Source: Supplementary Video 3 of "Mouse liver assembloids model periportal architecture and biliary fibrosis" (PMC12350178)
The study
The authors grow organoids from adult mouse hepatocytes (HepOrgs), combine them with bile duct cells and portal mesenchymal cells, and study bile handling and biliary disease in culture. In liver, bile canaliculi are narrow tubes formed between neighbouring hepatocytes.

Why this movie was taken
It is part of the functional testing of hepatocyte-only organoids. It shows one live, bubbly-shaped HepOrg at passage 2 in MM, the medium chosen for co-culture. CLF (cholyl-L-lysyl-fluorescein), a fluorescent bile acid analogue used to assess the transporters BSEP and MRP2, was added one frame after imaging began. Single panel, maximum-intensity projection; only a CLF colour scale is shown (black/blue low, through green, yellow and red, to white high). No other marker is labelled in the frames. Whole organoids were filmed by light-sheet microscopy at 37 °C. The printed clock runs from 20 to 580 min in the usable frames. Scale bar 50 µm.

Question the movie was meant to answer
How does the CLF signal in the organoid change over time, if at all, and where is it found?

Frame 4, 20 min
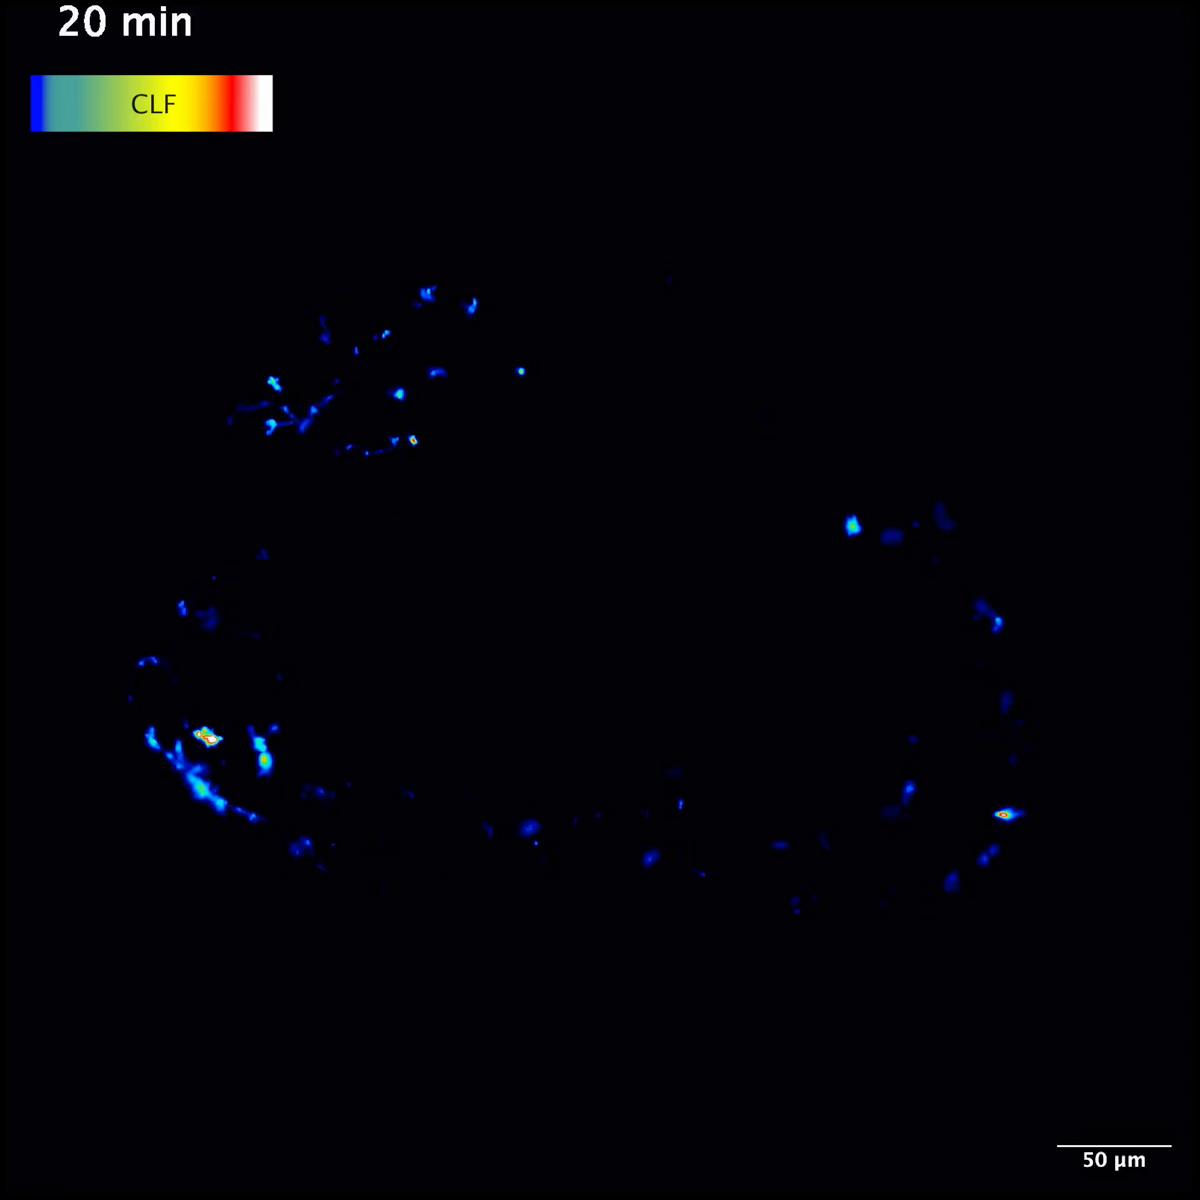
The organoid is a cluster of polarised hepatocytes, each with a basolateral membrane that takes up solutes and small apical patches. Where the apical patches of neighbouring cells meet, tight junctions seal off a bile canaliculus. From other work, CLF enters cells through OATP1B-type carriers rather than NTCP (PMC12169615) and gathers in canaliculi of mouse liver (PMC13334853); the apical pumps tested here are MRP2 and BSEP. The probe therefore tests the whole route: uptake, polarity, export and a lumen tight enough to hold the product. If that route works, CLF should gather between cells rather than fill them.

At 20 min, signal is sparse but already patterned. Thin, branching segments a few micrometres wide run for tens of micrometres in one upper lobe, and a thicker, brighter branched stretch follows the lower edge on the same side. These shapes fit canaliculi lying along cell-cell borders and are hard to explain as whole hepatocytes filled with dye. Elsewhere, only isolated spots trace the periphery, and a few compact foci are intense; these could be dilated canalicular pockets, vesicles or debris. The dark centre may be a cavity or tissue CLF has not reached. The organoid showed essentially no signal at 0 or 10 min on the same scale, so this is newly arrived CLF rather than autofluorescence. The medium stays below the display floor, so these sites hold dye above its level.

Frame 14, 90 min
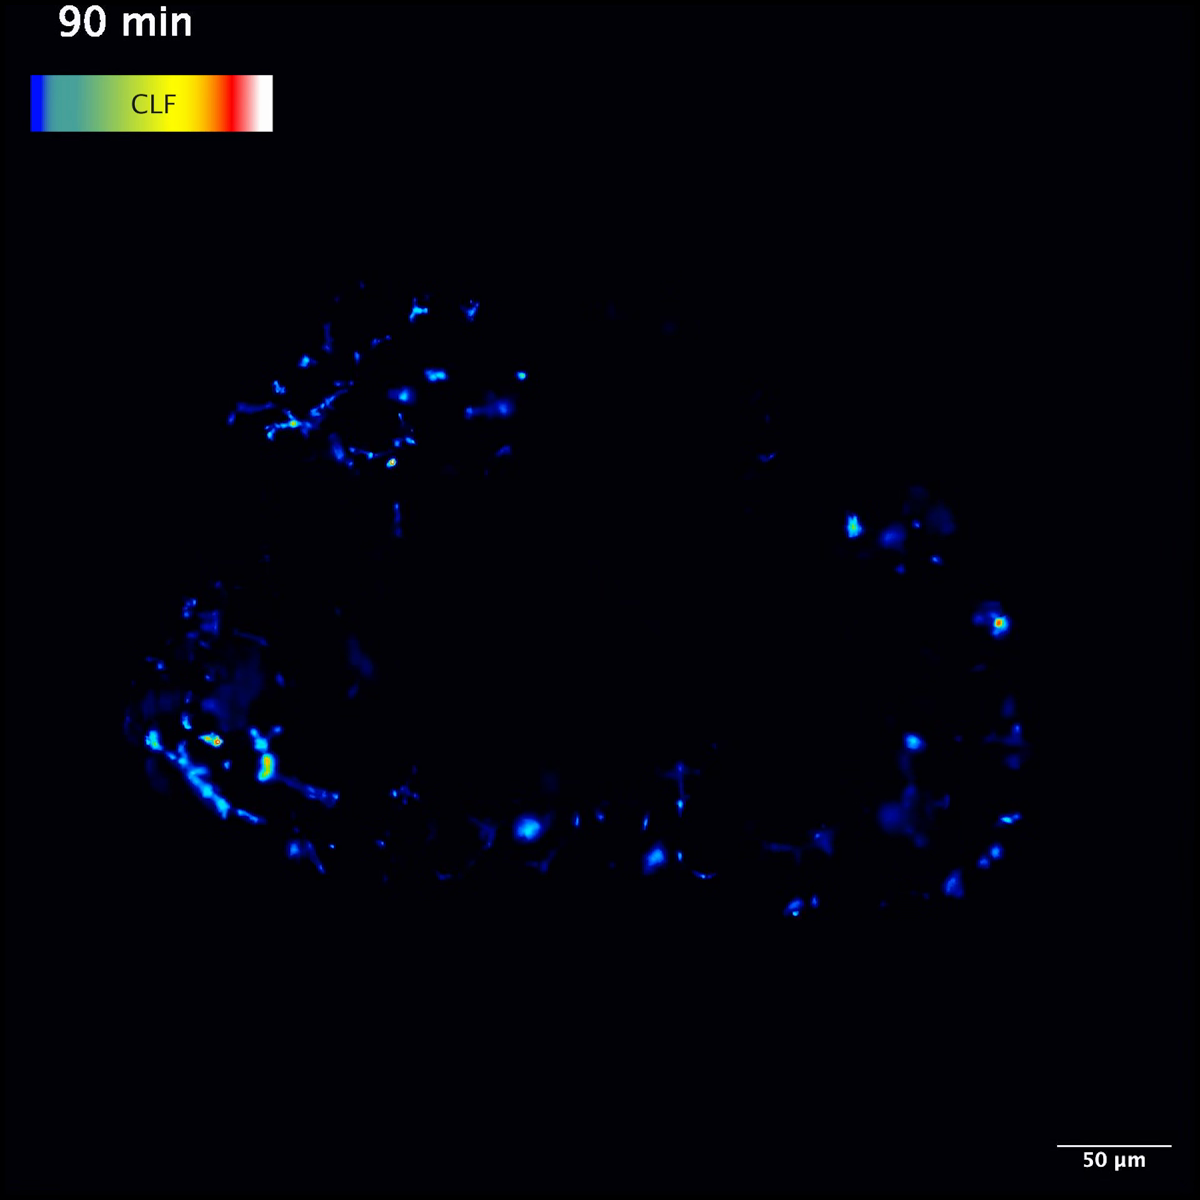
The hepatocytes load CLF quickly into more of their canalicular network, which then loses part of it. Most of the gain comes between 20 and about 40 min. Branches in the upper lobe join up, a straight segment lights up beside the bulbous pocket in the lower lobe, and short segments appear along the lower rim. The network holds near this level until about 70 min, then falls to roughly two-thirds of its peak by 90 min. The sharpest fall, between 70 and 80 min, is shared by all regions, so a change in imaging could contribute, but the regions then differ.

The lower lobe loses most, while the lower rim recovers and its rounded pocket ends brighter than before. The bulbous pocket peaks around 40 min and then dims, whereas the lobe's hottest focus stays at the top of the scale until 80 min and shrinks only by 90. Local export may therefore be outpaced by drainage, leakage or bleaching in some places, while blind-ended pockets retain dye. Canalicular contraction could also shift it. Faint patches tens of micrometres across, seen from about 70 min in the lower lobe and also at the opposite rim, could be CLF held in hepatocyte cytoplasm or a wider lumen. The centre stays dark, so no central pooling is visible.

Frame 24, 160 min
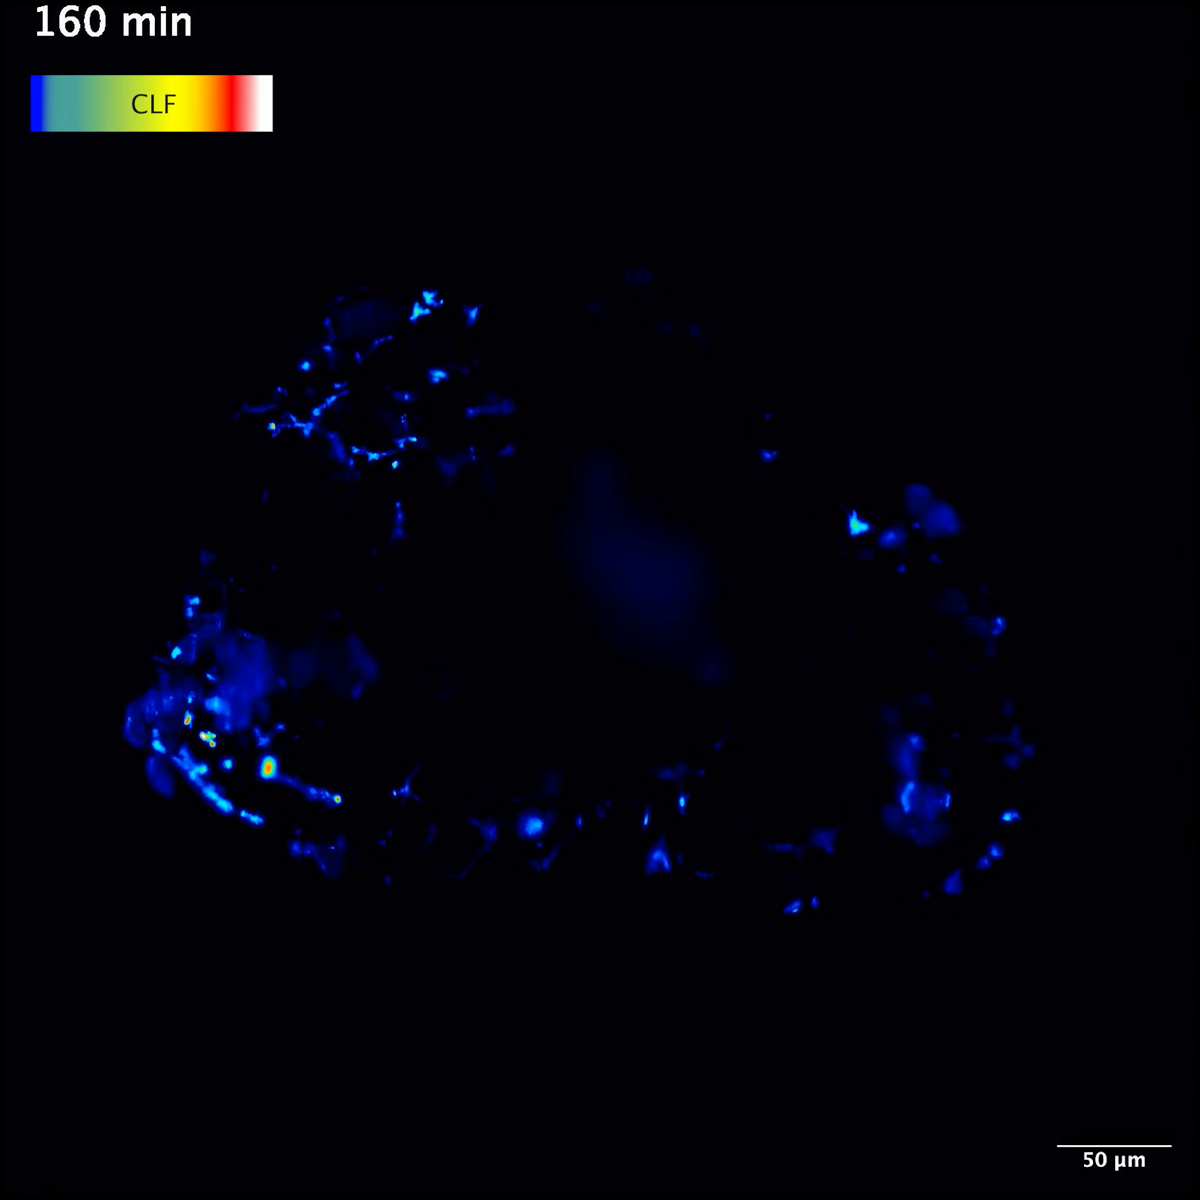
The organoid now fills a second, slower compartment. While the thin canaliculi hold a fairly steady CLF level, broad diffuse pools brighten steadily in the lower lobe and at the opposite rim. The previously dark interior gains a faint pool, first discernible around 110 min and over 100 µm long by 160 min. That is far larger than one hepatocyte, so it is probably a shared internal lumen, perhaps fed by canaliculi. No connecting channel is visible, however, and paracellular leakage, slow dye entry from the medium or scattered light from deep tissue could also contribute. The smaller rounded patches are closer to cell size, so some may be hepatocytes whose uptake outpaces export, or dying cells, rather than lumens.

The lower lobe's hottest focus almost vanishes between 90 and 110 min, then is intense again by 120-130 min. Loss and return at one site cannot be bleaching; an emptied and refilled canalicular pocket fits, though a moving vesicle or debris is possible. The bulbous pocket shows no such refilling: its core stays about as bright while its outline contracts by about a third and its total signal drifts down, as if it were narrowing around its dye. One intense focus on the far rim fades, so retention still differs locally.

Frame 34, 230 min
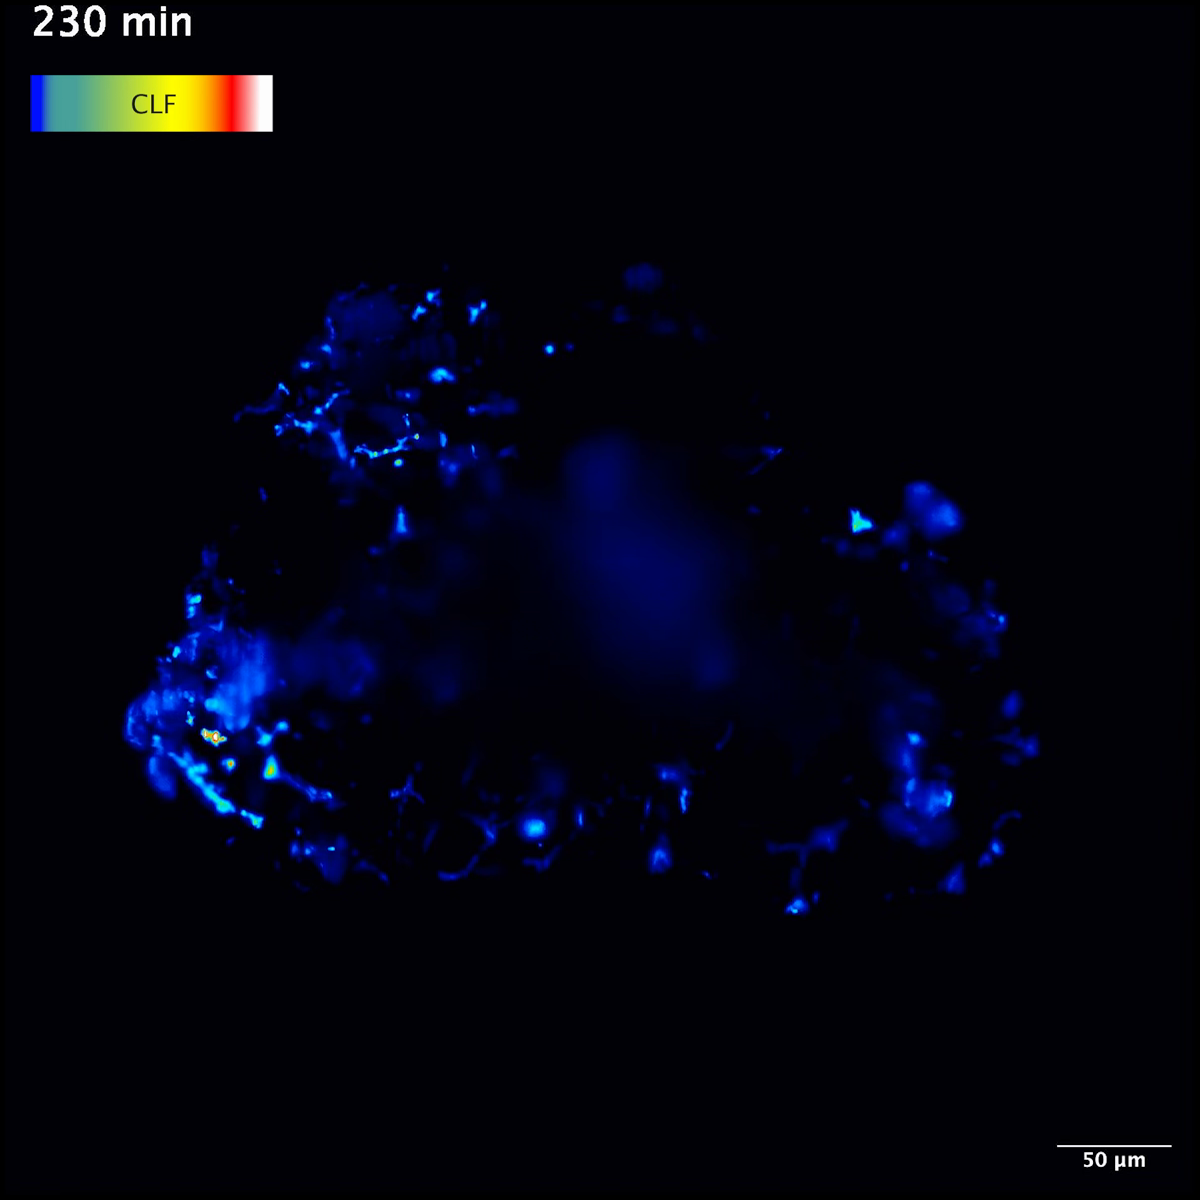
The organoid keeps moving CLF into its wider internal spaces while the canaliculi stay loaded. The central pool brightens about threefold and now shows a lobed, smooth outline about 120 µm long. Some of its apparent widening may just be dim edges becoming detectable. Its gradual, space-filling rise strengthens the case for a shared lumen. Fainter rounded patches now reach from the lower lobe's pool toward the centre; they could be linked chambers or CLF-loaded hepatocytes, but no continuous channel is visible, so the route of entry remains unproven.

The bulbous pocket stays intense until about 190 min, then by 210 min loses more than a quarter of its signal and tapers at its junction with the straight segment. The short branched stub at its other end and the hottest focus nearby brighten over the same period, arguing against general bleaching. The pocket has probably partly emptied, by drainage, contraction or leakage; some CLF may have moved into the stub, but no passage is resolved. By 230 min it has regained part of the loss, which suggests intermittent filling and release rather than permanent obstruction. A spot on the far rim likewise lights up at 190-200 min and is gone by 210.

More branched segments become visible along the lower rim, so hepatocytes there are probably still exporting CLF, only more slowly.

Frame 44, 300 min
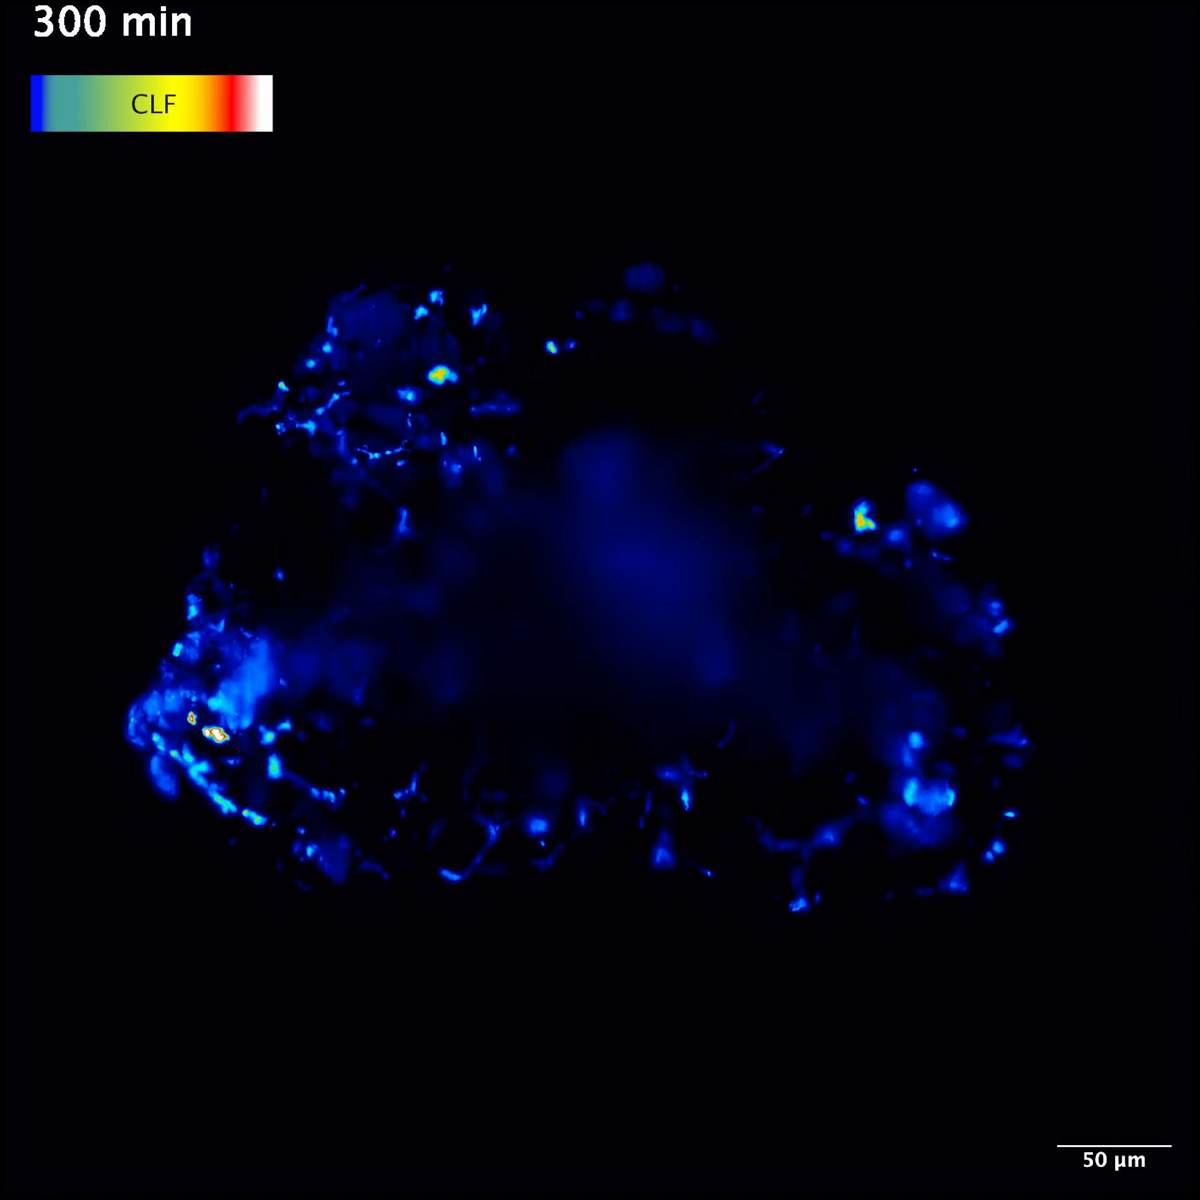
The organoid still gains CLF, but the canaliculi do not all share in it: a few compact sites concentrate dye while several canalicular segments lose signal. The largest pocket in the upper lobe and a focus on the far rim brighten progressively from about 240 min, and the lower lobe's hottest focus, already at the top of the scale, enlarges. They could be dilated canalicular pockets where export outpaces drainage, but without a membrane marker, vesicular storage or dying cells remain possible.

Meanwhile, the bulbous pocket dims until about 280 min and recovers only slightly, its straight neighbour becomes more beaded, and one thin line in the upper lobe loses about a quarter of its signal while branches beside it hold theirs. Simultaneous gains elsewhere argue against bleaching alone; local drainage, contraction or reduced export is more likely. The rounded lower-rim pocket also fades, which weakens the idea that it is blind-ended and retains dye.

The central pool brightens by roughly a third, more slowly than before, while faint haze spreads from it toward the far rim and lower lobe. This could be dye reaching connected chambers, but light scatter or slow uptake by intervening hepatocytes would look similar, and no channel is resolved.

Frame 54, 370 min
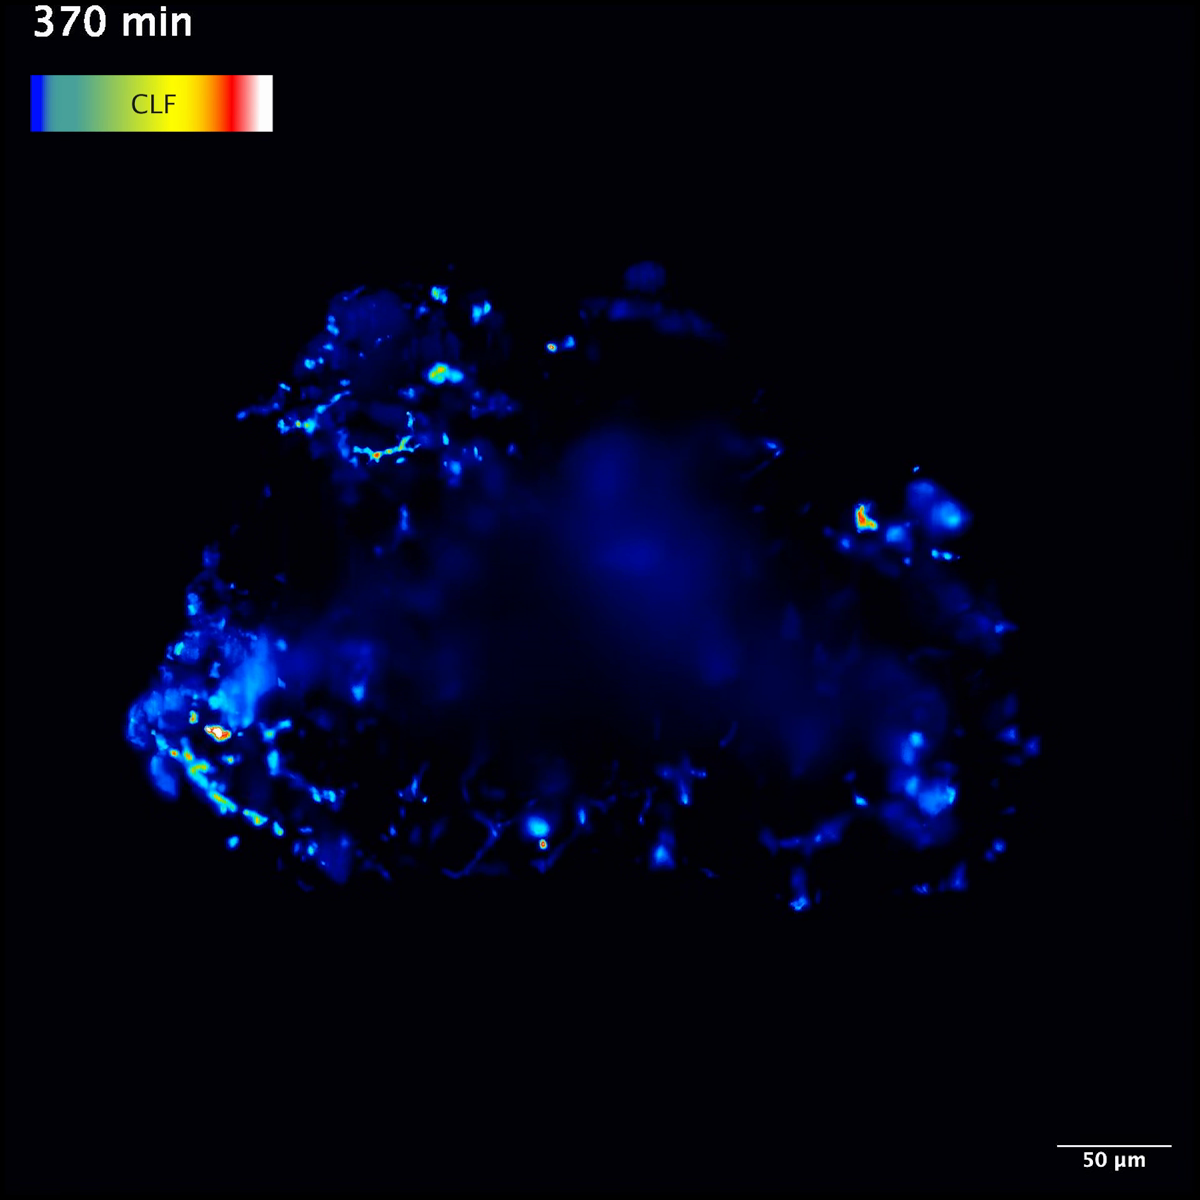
The hepatocytes probably still export CLF more than five hours after dye addition, and segments that had been losing signal refill. In the upper lobe, the thin line that had dimmed brightens from about 320 min and becomes nearly continuous, with a hot spot by 370 min. The lower lobe's straight segment also regains some signal. These canaliculi had therefore not closed or lost their seal permanently; export probably again exceeds outflow, although local contraction could also concentrate the dye.

The rounded lower-rim pocket re-brightens until about 350-360 min, then dims slightly. Beside it, a faint spot already present at 300 min grows into an intense focus about 3 µm wide by 350-370 min, while a nearby curved branch fades. Dye could be passing between connected segments, but no transfer is resolved, and the focus might be a vesicle or cell debris. Refilling here favours intermittent filling and release over steady drainage.

The central pool rises by only about 15%, suggesting that its inflow and losses are nearly balanced.

